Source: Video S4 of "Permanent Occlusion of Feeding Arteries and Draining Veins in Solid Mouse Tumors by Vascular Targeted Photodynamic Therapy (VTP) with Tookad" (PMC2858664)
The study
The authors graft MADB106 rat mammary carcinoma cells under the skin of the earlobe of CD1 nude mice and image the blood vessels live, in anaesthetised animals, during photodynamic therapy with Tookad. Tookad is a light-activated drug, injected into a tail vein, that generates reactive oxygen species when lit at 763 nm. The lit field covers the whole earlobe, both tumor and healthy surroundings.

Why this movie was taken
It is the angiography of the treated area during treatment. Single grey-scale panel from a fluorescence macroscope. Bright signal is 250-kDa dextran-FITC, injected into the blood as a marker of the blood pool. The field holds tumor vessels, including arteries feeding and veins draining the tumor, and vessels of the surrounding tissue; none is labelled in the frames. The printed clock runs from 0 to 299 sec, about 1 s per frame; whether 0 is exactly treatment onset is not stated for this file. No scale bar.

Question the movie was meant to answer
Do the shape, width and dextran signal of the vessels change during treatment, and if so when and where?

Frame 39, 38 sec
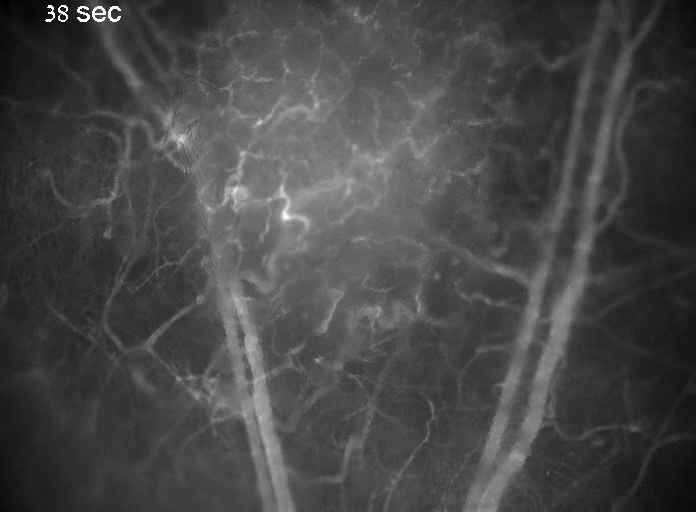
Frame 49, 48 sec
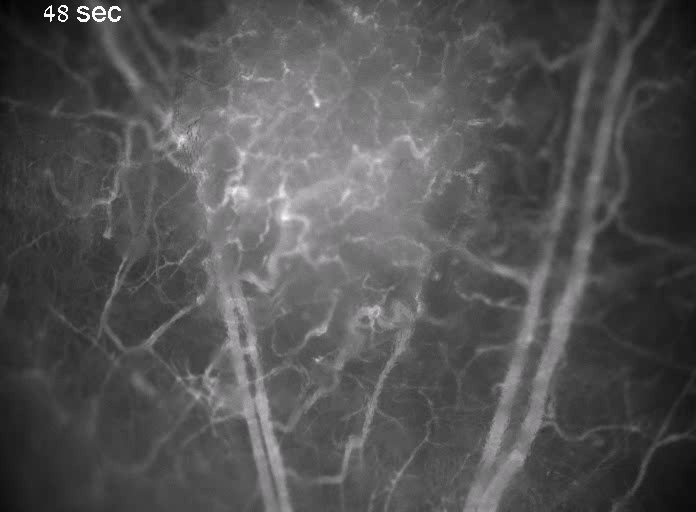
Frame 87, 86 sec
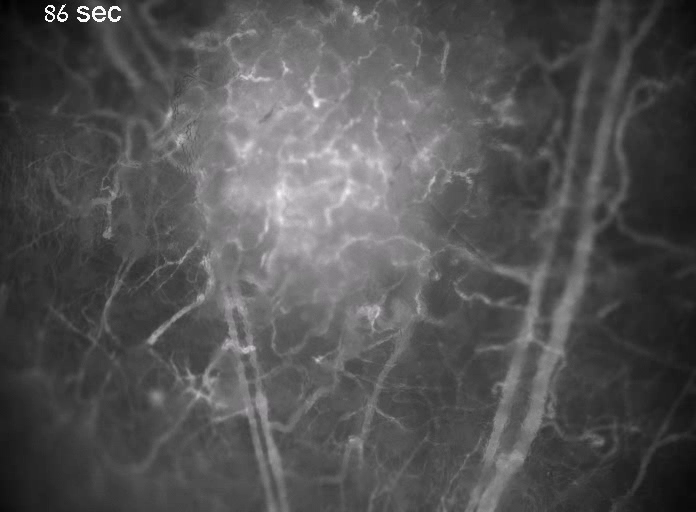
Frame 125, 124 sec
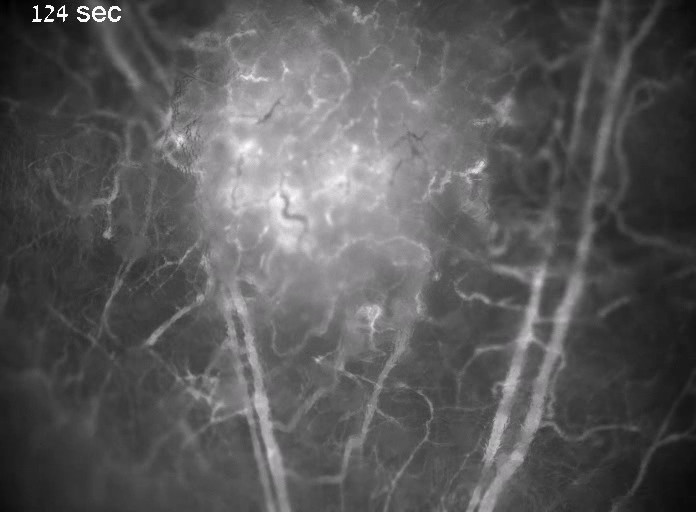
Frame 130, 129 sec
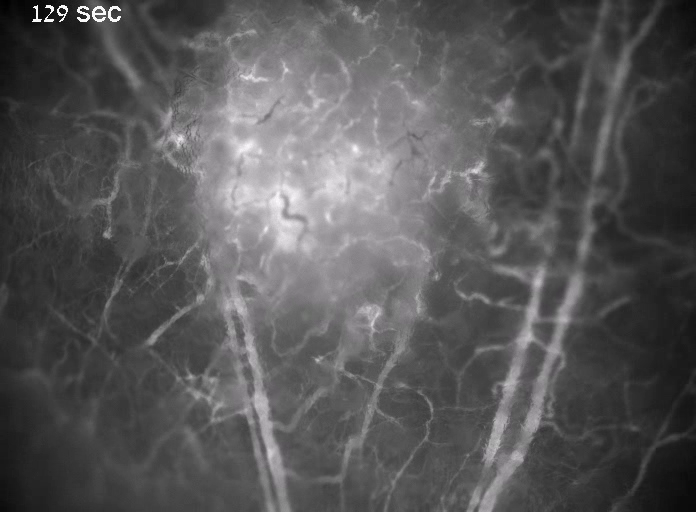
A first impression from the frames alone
Links that later turn dark were first unusually bright with plasma: a bright-then-dark sequence. Seen in frames: several dark columns occupy courses that earlier stood out as bright plasma. The upper diagonal link is bright at about 25-42 s and dark from about 72-86 s. The kinked vessel is bright to about 60 s and dark by 93-130 s. The curved vessel is bright at 76-86 s and dark from about 153 s to the end. The upper link with the bright dot (48-93 s) is dark at about 213-256 s. The winding link is bright at 170-180 s and dark from about 273 s. Established: red cells exclude dextran, and unequal flow at branches separates plasma from cells. Inference: each link may pass through a cell-poor stage, as inflow drops and red cells stop entering, before packed cells arrive or plasma leaks away. Dextran brightening would then be an early sign of failure rather than of better perfusion. The kinked vessel later turned bright again, so the sequence is not a one-way end point.

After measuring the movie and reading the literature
Tumor vessels turn from bright to dark
During light treatment 17 of 65 small tumor vessel pieces that first glowed with blood dye later became dark lines, but pieces that never darkened had brightened just as often, so early brightness did not foretell failure in this one animal.

The idea that early dye brightness warns of vessel failure came out negative, and the tests it needs most (labelled red cells with dextran, light-only and drug-only ears, depth stacks) cannot be run on these files. What follows is one animal and one movie.

Small tumor vessels that glow with injected dextran do later become dark lines. The diagonal, kinked and curved links peak at frame index 28, 38 and 76 and darken from 81, 93 and 151 (crops). Bright and dark profiles share centre and width in 4 of 4 links, and a uniform brightness drop at frame 131 cannot explain it. At least one dark track had no prior bright peak.

The glow does not mark the doomed links. I took all 65 tumor link pieces bright in the first 12 frames by one rule. Brightening occurred in 7 of 17 that darkened and 19 of 48 that did not. Other time limits and link definitions agree; other dark thresholds give slight, untested excesses (10/24 vs 15/41, 6/12 vs 20/53). An earlier apparent difference came from unequal selection. From brightest point to darkness took a median 90 s, but from 25 to 221 s. Neighbouring pieces are not independent, so a modest effect remains possible.

Why do bright vessels turn dark? In 17 of 17 pieces the surroundings are brighter than at the start when the lumen is darkest, with any of three reference areas or none. The lumen itself is about back at its starting level with references (median 1.01-1.20), yet lower without one (0.87, 13 of 17 below start). So leaked dextran around the vessel is a large part of the inversion, and loss or shielding of dye inside is a part of unknown size. Red cells or clot are the likely shade, but this is inferred. Video S2 shows labelled cells standing along dark strands by eye; my automated check did not support it. Six of 17 pieces became bright again, including the kinked vessel, which argues against a fixed clot there.

The source paper already reports each part: a rise in tumor vessel fluorescence peaking at 22 s (Figure 4; text), arterial volume rising and collapsing (Figure 5), clots (Figure 6), and leakage with dark shadows attributed to clots (Video S4 legend). It does not pair the phases by link or mention the return. Dark or stagnant vessels with leakage are also known from antivascular ultrasound (PMC9800738), and red cell agglutination from other photodynamic work (PMC2362794). What is left as new is small: the pairing, its lag and the reversals.

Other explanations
1. Plasma-rich, cell-poor stage as a warning of failure (first reader), about 8%. For: nine of ten followed links have peaks of 1.06-1.42 times baseline raw lumen, one 0.97; looser and stricter dark thresholds give slight unproven excesses (10/24 vs 15/41, 6/12 vs 20/53). Against: 7/17 vs 19/48 in the main test, and a long, variable lag (25-221 s). The required test with labelled red cells cannot be run here.
2. Another depth, or a trough between bright neighbours, about 5% for the main links. For: several automatic 'dark links' were static troughs (1, 2, 3, 16, 22, 24). Against: 4 of 4 profiled links share centre and width. No 3D data.
3. Clot (authors' reading) rather than packed red cells: not separable here, and included in the best reading. The 6 of 17 pieces that brighten again argue against a fixed clot in those pieces.
4. Display or lamp change, about 1%: the step at frame 131 is uniform and several dark phases began earlier.

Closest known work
Nearest: PMC2858664 (source, opened): reports early brightening, leakage and later dark shadows, not paired link by link. Left as new: only the pairing on the same courses, the lag and re-brightening in 6 of 17 pieces, in one animal.
PMC9800738 (opened at passages): antivascular ultrasound with dextran in tumors. Same: leakage, flow reversal, then vessels dark or with stagnant erythrocytes; warns that leaked dye hides shutdown. Differs: ultrasound, two-photon, no test of early brightening.
PMC2362794 (opened at passages): BPD photodynamic therapy; platelet aggregates and red cell agglutination narrow the red cell column. Differs: no plasma-dye sequence.
PMC7019176 (opened at passages): photodynamic therapy, stasis seen with rhodamine dextran at 2 h; not during light.
PMC3608732 (opened at passages): electrochemotherapy, vascular lock and dextran leakage.
PMC3996193: abstract only, not opened.
Searches 18, 22, 24, 32, 33 showed no report of a plasma-rich stage before stasis; that is limited to open titles and abstracts.

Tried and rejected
A first comparison favoured the first reader (rise 0.050 vs 0.018, p=0.03), but dark links and controls came from different detectors and controls started brighter. One selection rule for all links removed it. The dark detector also returned static troughs. The S2 puncta measurement was uninformative. Claims about lumen level depend on the reference area; I therefore repeated it with three references and none. First script failed on a missing module.

